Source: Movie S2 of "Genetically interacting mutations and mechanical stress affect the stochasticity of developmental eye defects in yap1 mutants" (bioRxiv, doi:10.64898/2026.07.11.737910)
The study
The authors study zebrafish carrying the yap1 nl13 mutation, in which some eyes develop coloboma (failed closure of the choroid fissure, the gap on the ventral side of the optic cup). They use live confocal imaging to follow how these eyes form.

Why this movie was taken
It is one of a pair (Movies S1 and S2) following early development of the retinal pigment epithelium (RPE), the outer layer of the eye, in control and yap1 nl13/nl13 embryos. From the order, this is probably the mutant, raised at 32°C, but the file has no label and the genotype is not certain. Single panel, lateral view of the developing optic vesicle in a living, anaesthetised embryo. Green: E1-bhlhe40:GFP, which marks RPE cells. Grey: β-actin:HRAS-RFP, which outlines cell membranes. The methods give one z-stack every 5–20 min for up to 14 h; the exact interval, start time and scale of this file are not stated.

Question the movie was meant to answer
When and where do RPE cells appear in this embryo, and what happens to their shape and position over time?

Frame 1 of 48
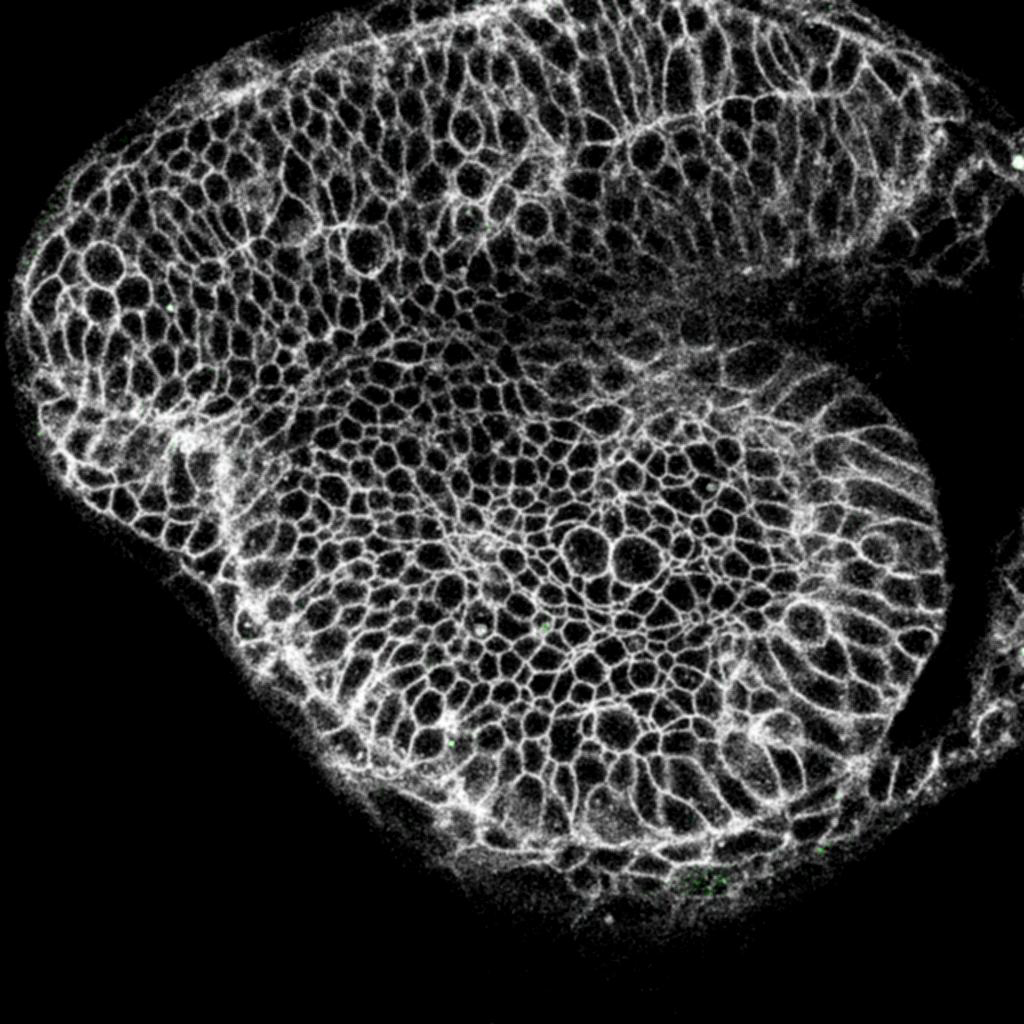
The eye is still at the optic vesicle stage here, and no cell has clearly switched on the RPE reporter. The vesicle is a bulge of neuroepithelium continuous with the forebrain, and a cleft already partly separates the two. HRAS-RFP outlines tightly packed progenitors, elongated and side by side at the free edge but cut across as small polygons in the interior. Large, round cells scattered among them, including an adjacent pair near the vesicle's centre, are probably in or just out of mitosis, so the tissue is still proliferating. A thin layer of flatter cells, probably surface ectoderm, covers the outer side.

In zebrafish generally, a small group of dorsomedial vesicle cells becomes RPE. These cells flatten and spread as a sheet around the back of the neural retina while the retina folds into a cup, eventually reaching the choroid fissure margins. Yap1, a transcriptional co-activator working with TEAD factors, promotes RPE fate, so its loss could reduce the number of founders, their spreading, or both.

E1-bhlhe40:GFP should show when that fate begins. The few faint specks now fill no cell outlines and are probably noise, debris or autofluorescence. RPE identity is therefore not yet detectable in this view, although cells could be specified before enough GFP accumulates.

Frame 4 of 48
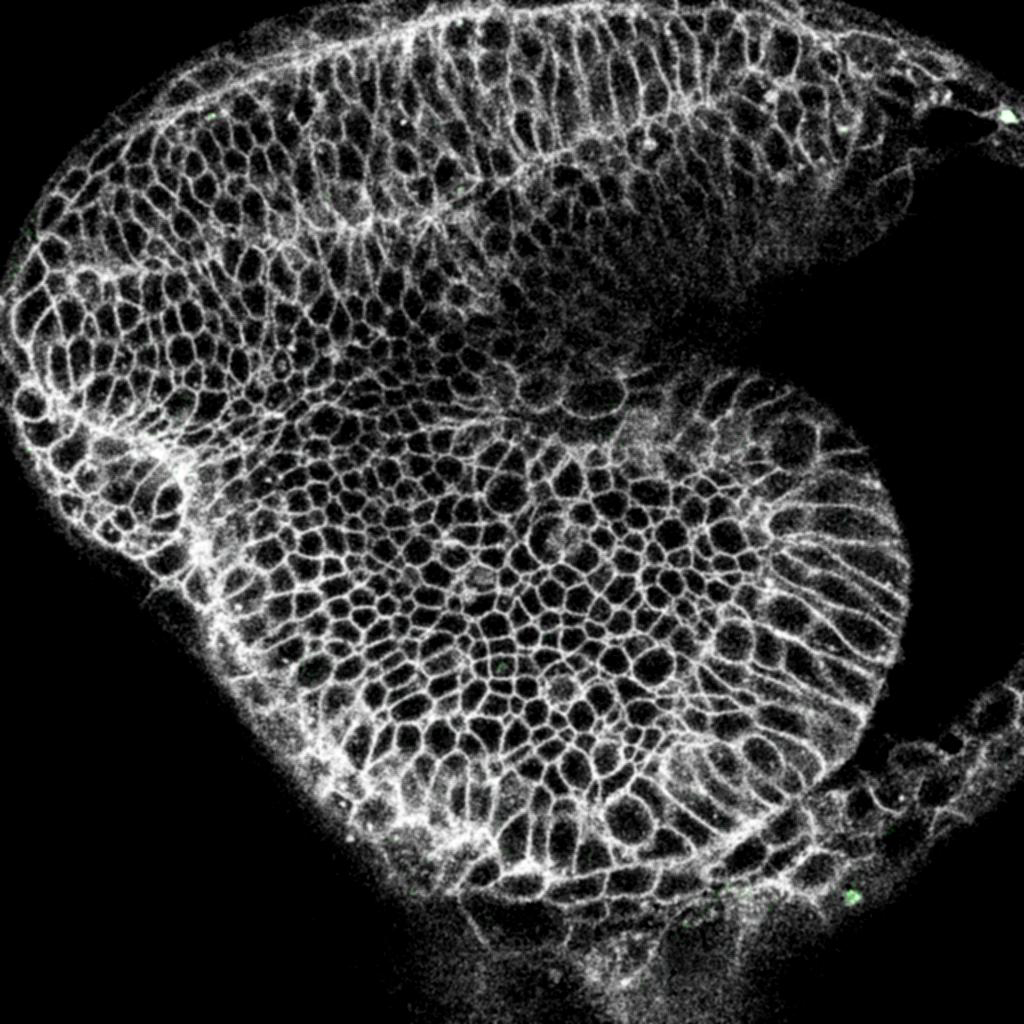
The optic vesicle is still a proliferating neuroepithelium, with no recognisable RPE founders yet. The large adjacent pair of round cells near its centre has gone, and other round cells have appeared elsewhere. This fits progenitors that round up briefly to divide and then rejoin the packed epithelium, although a small shift in focal plane could also bring different cells into view. Along the free edge, the progenitors now form a more regular palisade of long, side-by-side cells, and the vesicle remains broadly joined to the forebrain.

In the forebrain, a membrane-rich line between the two sides is now traceable much further. Apical surfaces may be aligning along the midline, but a change of plane would look similar.

E1-bhlhe40:GFP still fills no cell outline. The brightest speck lies outside the neuroepithelium, so it is probably debris or autofluorescence; a faint punctum inside the vesicle is too small to call reporter onset. This absence cannot yet be read as a yap1 effect, because a control could also be negative this early.

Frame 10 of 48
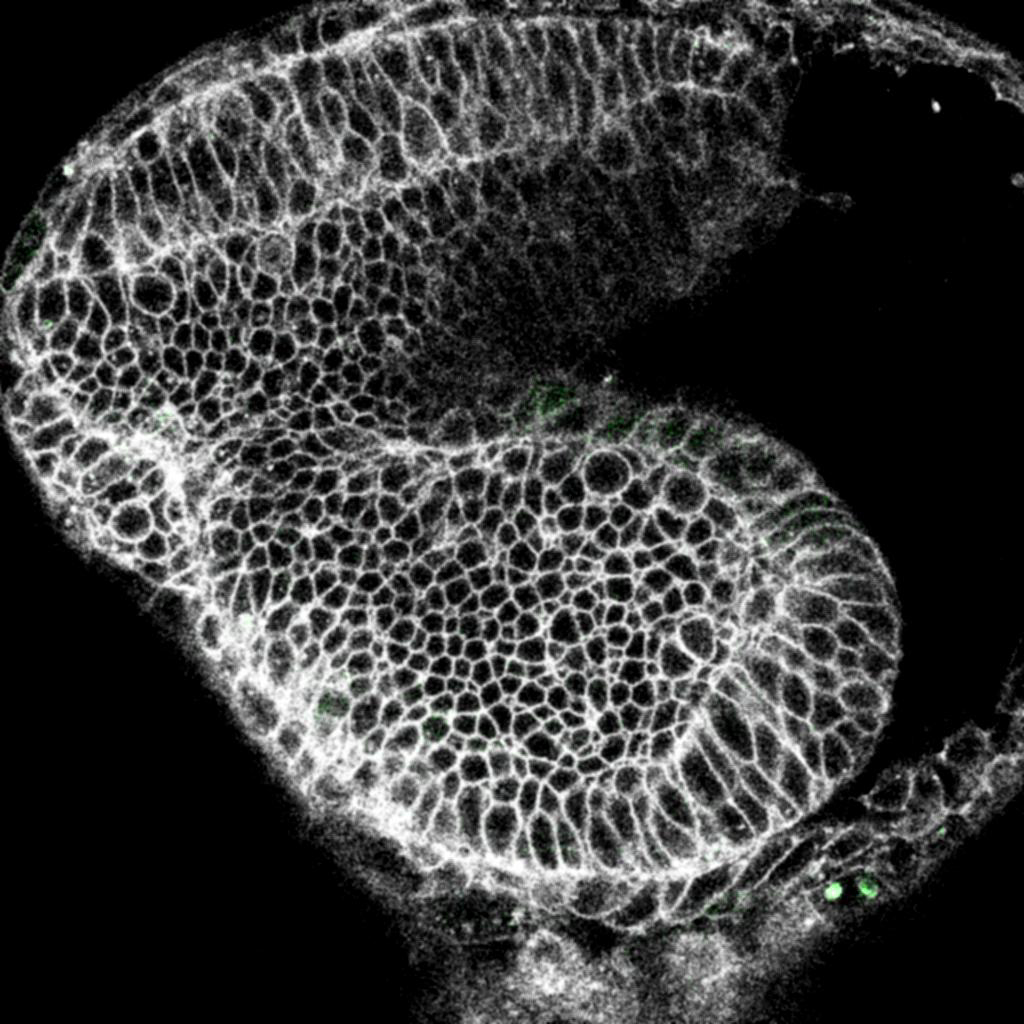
The first RPE cells are switching on E1-bhlhe40:GFP along the brain-facing edge of the optic vesicle. Faint, diffuse signal appeared at about frame 6 in one small group near the cleft's closed end, then strengthened. From frames 8–10 a second patch lit up in tall cells of the posterior shoulder, with only dim cells between the two. Those shoulder cells brighten where they stand, still columnar, so local reporter onset explains their label better than movement from the first group. In other zebrafish embryos this reporter also starts dorsomedially, at 16–17 hpf, and extends posteriorly and ventrally (PMC8530511). GFP must be made and mature, so specification probably came earlier. If this is the mutant, Yap1 loss does not completely block RPE onset, although founder number cannot be judged from one plane. The bright spots outside the vesicle are still probably debris or autofluorescence.

Meanwhile, the palisade of progenitors has become more continuous around the vesicle's margin. Round cells repeatedly appear near its inner ends, consistent with division at an apical surface there. The labelled cells show no clear flattening yet.

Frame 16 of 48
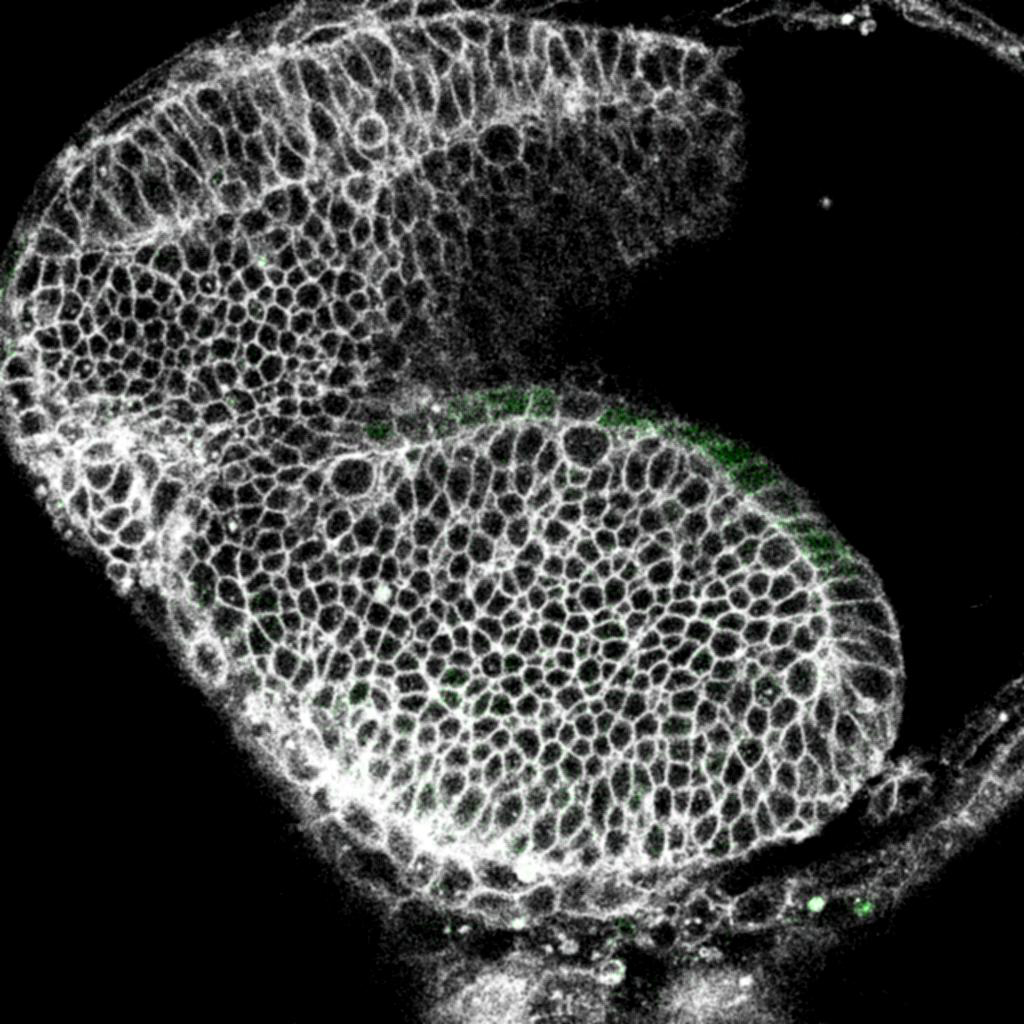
The presumptive RPE is maturing into a recognisable population: E1-bhlhe40:GFP has risen steadily and now marks a nearly continuous, one-cell-thick strip along the brain-facing side of the vesicle. The strongest expression has shifted from near the cleft's closed end toward the posterior rim. Patches mostly brightened in place, so GFP accumulation and newly expressing cells probably explain this better than long-range migration. Some mid-strip cells look low and stretched along the surface, perhaps beginning to flatten, while labelled cells nearer the rim remain taller.

A sharp membrane line now separates this strip from the future neural retina, and large round cells sit against its retinal side. This supports an apical interface where progenitors divide. Meanwhile, the posterior and ventral palisade has shrunk to a narrow crescent as small retinal profiles replaced it, which fits cells moving around the rim into the retina, although focal drift could contribute. If this is the mutant, RPE differentiation is progressing, but its extent needs comparison with a control.

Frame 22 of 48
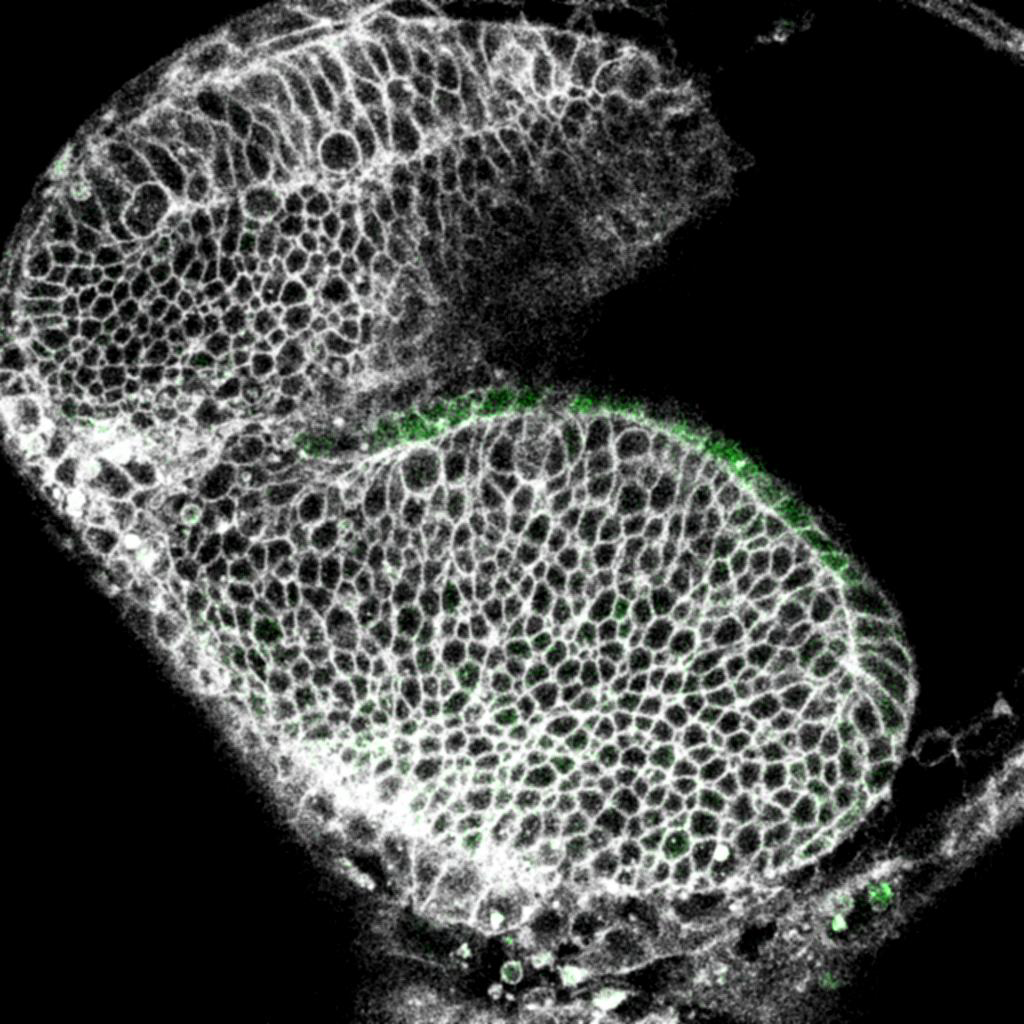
The RPE cells are now flattening while they continue to build up reporter. E1-bhlhe40:GFP has become brighter and more even along the brain-facing surface, and the labelled layer over the posterior shoulder has thinned from fairly tall cells to a low strip. In zebrafish RPE generally, flattening lets few, almost non-dividing cells cover a large area by changing shape through their cytoskeleton (PMC8530511).

The labelled domain also reaches further toward the cleft's closed end, either because cells there have accumulated detectable GFP or because they have spread. Its bright posterior limit has barely advanced, so flattening here has not yet carried RPE around the rim. Beyond it, unlabelled or barely labelled cells remain tall and now fan and curve around the rim, which fits continued movement into the retina, although single cells cannot be followed through the turn.

Round cells still appear along the retina's apical face, so progenitors probably keep dividing. Weak GFP inside retinal cells has risen steadily since about frame 13, to roughly a tenth of the level in the RPE strip. This is probably low reporter activity in early retinal progenitors, which this line shows faintly and transiently (PMC8530511). If this is the mutant, early RPE flattening does not strictly require normal Yap1.

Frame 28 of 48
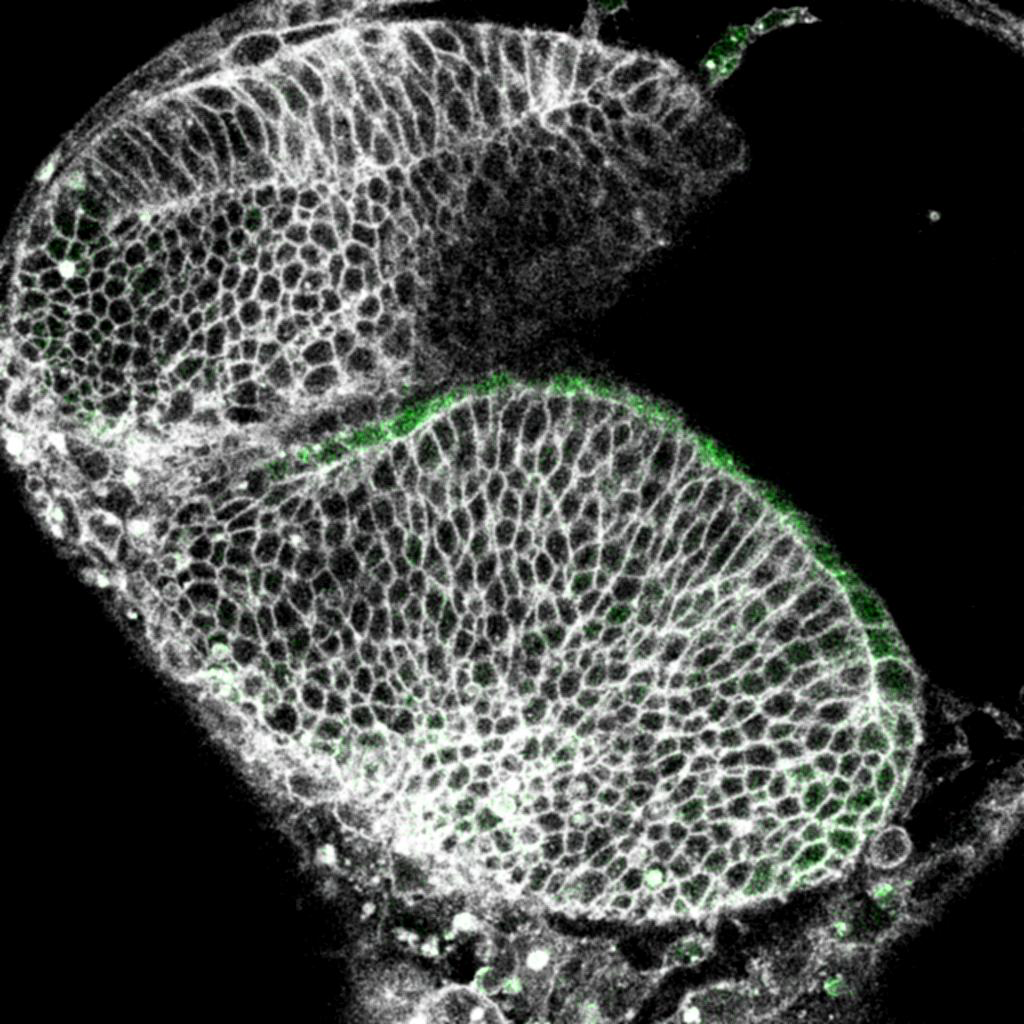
The RPE domain is now extending into the posterior rim, while the cells behind its leading edge keep flattening. E1-bhlhe40:GFP fills several rim cells that lie beyond its earlier limit. These cells are still tall and brightened progressively near the turn, so local reporter onset probably contributes alongside any displacement by spreading neighbours. Over the back of the retina the labelled layer has become a thinner, brighter strip, and it reaches slightly further toward the cleft's closed end.

Next to it, retinal progenitors have changed from mostly polygonal profiles to long ones fanning out from the RPE interface. This fits columnar cells reorienting as the cup bends, although a tilted section would look similar.

The faint reporter signal in the central retina has stopped rising and is starting to fall, but GFP is still building up in small cells at the ventroposterior rim. These could be late RPE recruits or the retinal edge that becomes the ciliary marginal zone, where this reporter also comes on, posteriorly first, at 20–22 hpf (PMC8530511). A separate GFP-positive cell with long processes, outside the brain, is possibly migrating neural crest. If this is the mutant, RPE expansion is continuing.

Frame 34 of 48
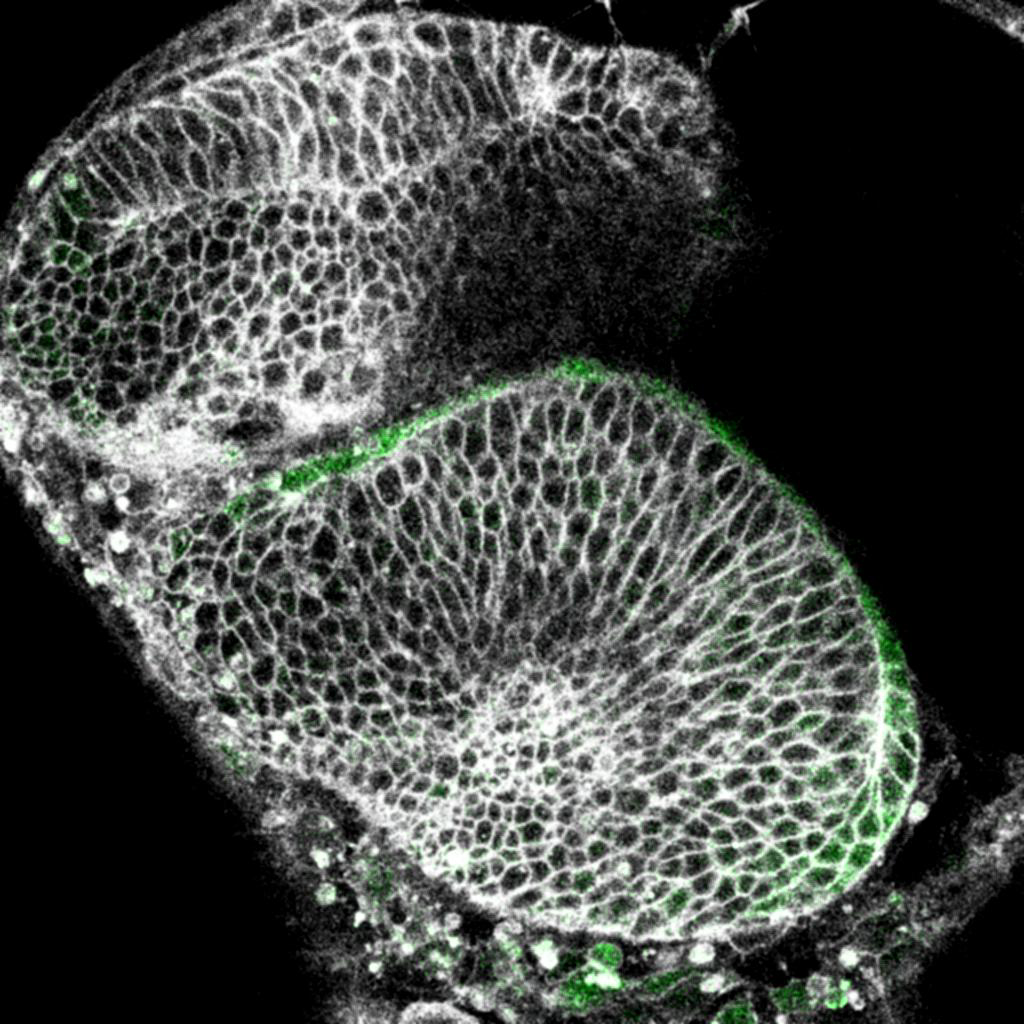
The RPE is now wrapping further around the posterior rim, with flattening following the advance. Rim cells that were tall and E1-bhlhe40:GFP-positive have become a low, bright strip, and the membrane-rich interface separating them from the retina reaches further ventrally. Beyond it, weakly labelled cells have become slender and tilted along the ventroposterior margin. The central retina's faint signal has largely faded while theirs has risen, so this is regional reporter activity: late RPE recruits, or future ciliary marginal zone at the retinal edge. At the other end, labelled RPE also extends closer to the cleft's closed end.

Retinal progenitors now radiate around a compact patch of small, membrane-dense profiles. This patch is probably lens placode or retinal basal ends cut across, so the pattern fits cup formation, although focal drift may exaggerate it.

Small, bright, round bodies now dot the anterior-ventral eye margin, and more lie in the tissue beneath the eye; they are possibly dying cells or fragments. GFP-positive cells outside the neuroepithelium change position and newly appear beneath the eye, consistent with migrating crest. If this is the mutant, Yap1 loss has not stopped RPE spreading; fissure coverage cannot be judged here.

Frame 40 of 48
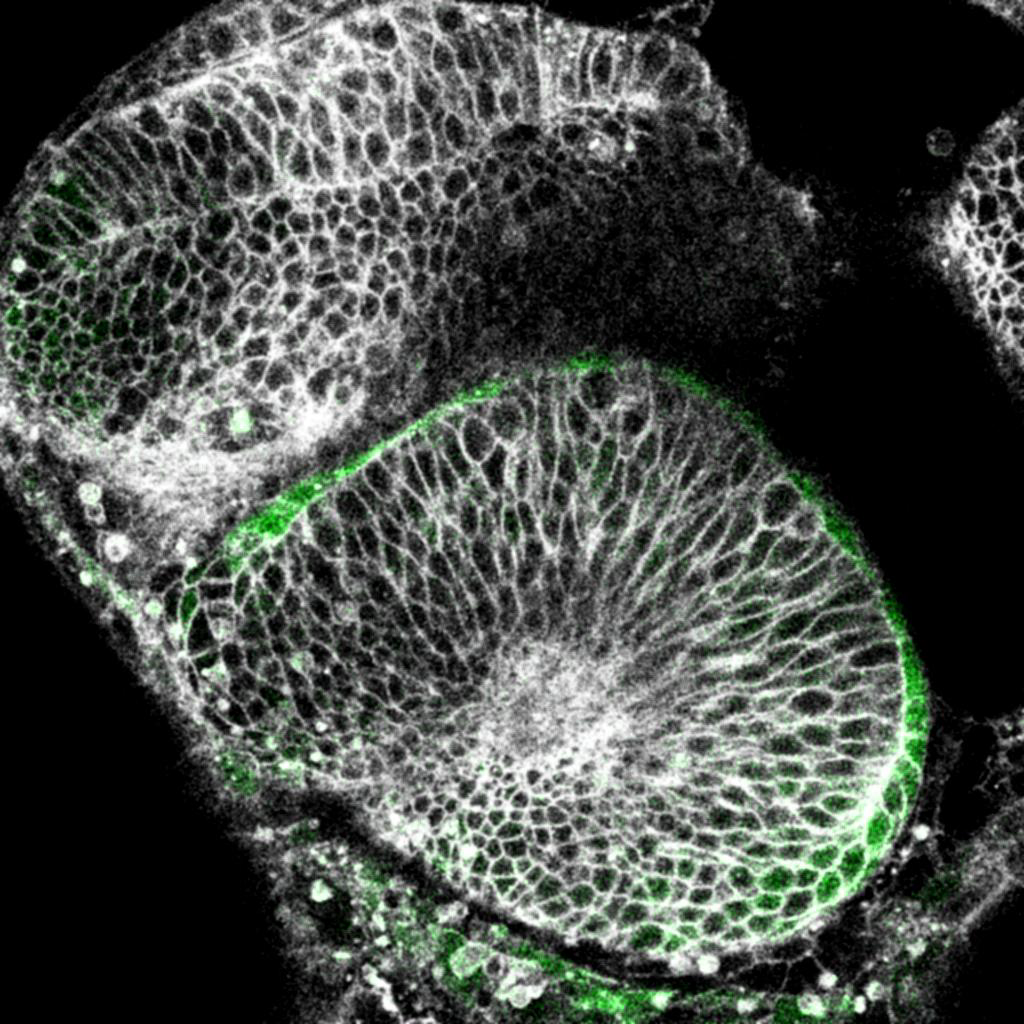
The RPE is now wrapping both ends of the retina. At the ventroposterior rim, the tall, tilted cells have become a row of shorter, plumper E1-bhlhe40:GFP-positive cells, continuous with the flattened sheet behind them. Their place in that outer row favours RPE recruitment; rising GFP alone would not, because ciliary marginal zone cells also switch this reporter on (PMC8530511). The dimmer, polygonal cells deeper and further ventrally could be that zone. Anteriorly, a low, curved labelled cell now lies around the rim beyond the bright strip, so expansion has probably turned this corner too. Over the back of the eye, thin stretches alternate with thicker, brighter ones, perhaps where nuclei bulge from flattened cells.

Retinal progenitors are more elongated and converge on a fine, membrane-dense centre, which now looks more like their basal ends than lens, although the focal plane has probably shifted. Large round cells beneath the RPE suggest continued apical divisions. Weak reporter signal is also rising in the anterior forebrain, outside the eye. If this is the mutant, RPE recruitment and flattening continue, but one plane cannot show whether the fissure margins are covered.

